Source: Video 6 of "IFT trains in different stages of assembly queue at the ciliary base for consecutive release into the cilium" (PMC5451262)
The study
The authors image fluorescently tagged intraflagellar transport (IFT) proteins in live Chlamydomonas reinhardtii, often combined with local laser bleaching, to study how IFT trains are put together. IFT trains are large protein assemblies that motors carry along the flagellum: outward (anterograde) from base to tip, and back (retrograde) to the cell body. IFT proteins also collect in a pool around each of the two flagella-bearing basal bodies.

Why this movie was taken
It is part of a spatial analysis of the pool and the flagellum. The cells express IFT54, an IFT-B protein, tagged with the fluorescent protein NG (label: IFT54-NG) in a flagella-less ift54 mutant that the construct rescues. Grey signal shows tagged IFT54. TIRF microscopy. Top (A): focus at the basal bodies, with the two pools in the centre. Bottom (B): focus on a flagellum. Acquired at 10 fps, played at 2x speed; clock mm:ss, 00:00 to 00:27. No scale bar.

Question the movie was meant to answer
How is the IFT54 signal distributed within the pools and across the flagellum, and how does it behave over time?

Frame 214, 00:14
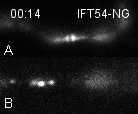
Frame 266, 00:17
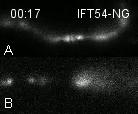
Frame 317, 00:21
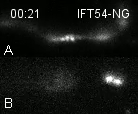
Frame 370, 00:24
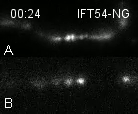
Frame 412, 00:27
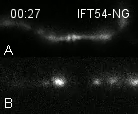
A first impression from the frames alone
Successive trains tend to alternate between two sideways lanes. Seen: the file at frames 329-353 reads as a zigzag, with consecutive trains on opposite sides of the flagellar midline, and the order is kept as all advance. Three trains at frames 94-106 show the same alternation, and so does part of the file at frames 11-19. The notes reported stable offsets but not an order in lane use. Inference: release may rotate among doublets or avoid one that has just been used, for instance because loading sites around the basal body need time to refill. With few lanes resolved, chance alternation is quite possible, and frame 130 looks less regular.

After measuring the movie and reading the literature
Train lanes zigzag, but order looks random
Protein trains in one algal flagellum keep to different sides and some short files form a clear zigzag, but over about 50 trains they switch sides no more often than shuffled order would, and the source paper already describes the lanes, local alternation and the lack of a pattern.

Tests that the claim needs but that could not be run come first: assigning trains to doublets in 3D, and matching release sites in the pool to trains, since panel A and panel B have different focus. So nothing here tests the cause. The result concerns side order in one flagellum, with two comparison movies.

Intraflagellar trains run along nine doublets under the membrane (established), so trains on different doublets should appear at different heights. The first reader saw five trains in a zigzag and asked whether release alternates.

The zigzag is real in two of three quoted files. At frames 329-353 offsets are -0.40, +1.01, -1.32, +1.63 and -0.51 pixels, leading to trailing; at frames 94-106, +0.96, -1.63, +1.44; frames 11-19 alternate only at the rear. The trains share frames, so sway over time is not the cause. Each keeps its side: halves of 41 tracks correlate at 0.81.

The general tendency was not found. Among 51 tracks there were 26 same-side runs, with 26.5 expected. The longest alternating stretch, six, is the shuffle average, and 83% of shuffles hold five or more. Side changes were not in significant excess under any filter, nor after joining fragments.

The test had power for the full set. Synthetic movies with strict or 75% alternation gave 0.68 and 0.60 side changes, random order 0.53, the real movie 0.485.

One result stands against this. In the longest tracks, neighbouring offsets are negatively correlated: -0.34, p = 0.019, and -0.32, p = 0.025, after joining fragments. In that subset the 75% rule fits about as well as random order. The p values are uncorrected, and the correlation shrinks to -0.13 with shorter tracks. A weak avoidance of the side just used is therefore not excluded. Also, my track rate is well above the paper's train rate, so some tracks may be pieces of one train.

In Video 1, same protein, 0 of 2 flagella showed excess alternation; Video 7 agreed but has few tracks. Lanes were measurable in both.

The source paper had been here. The Video 6 legend describes top and bottom trains, the Figure 5 legend notes alternation of left and right trains, and the text says no particular pattern was observed although consecutive trains often leave from distinct sites. Its speculative model has triplets that restart once vacated, close to the refill idea. What is left is a number for a statement already made. The lead is ordinary.

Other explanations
1. Weak avoidance of the side just used (about 75% or less). For: lag-1 -0.34 (p = 0.019) and -0.32 after joining (p = 0.025) in long tracks. Against: side changes not in excess; -0.07 with tracks of 8 or more, -0.13 after joining; Video 1 has the opposite sign. About 0.15.
2. Strict alternation or rotation between two sides. For: two local zigzags. Against: for tracks of 8 or more the real side-change fraction is at or below all 35 strict sims; same-side runs of up to 4. About 0.02. Rotation among nine sites was not simulated.
3. Resolution bias: close same-lane trains merge, opposite-lane ones are resolved. Small in random sims: lag-1 -0.035 to -0.074. May add to the visual impression.
4. Whole-flagellum wobble. Against: opposite-side trains are in the same frames.
5. Opposite-side neighbours as parts of one wide or split train. Not excluded, given the high track rate.

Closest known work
PMC5451262 (source, opened, passages and three figures): same movie, lanes, noted local alternation, and 'no particular pattern'. What is left as new is only a numerical test of side order, which agrees with their statement. PMC11770126 (opened, passages): anterograde trains on B-tubules, retrograde on A-tubules, most crossings between trains on separate doublets; supports use of several doublets, but the passages do not give order of use. PMC5662288, PMC7017341, PMC9891718 (not opened; abstract openings only): tip remodelling and IFT injection. Trypanosome trains on two sets of doublets is a recalled lead that searches 21 and 32 did not return.

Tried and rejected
Train spacing bins (0-10, 0-15, 10-25, above 25 px): no significant excess of side changes; two 0-15 px bins had nominal lag-1 p of 0.04 and 0.03. Length and sharpness filters: nominal lag-1 effect in the longest tracks only. Joining six fragment pairs did not change the result. A slow simulation finished 7 runs and was replaced. Simulations lack split trains, retrograde trains and real focus changes.
Could not be run: 3D assignment of trains to doublets; matching panel A release sites to panel B trains.

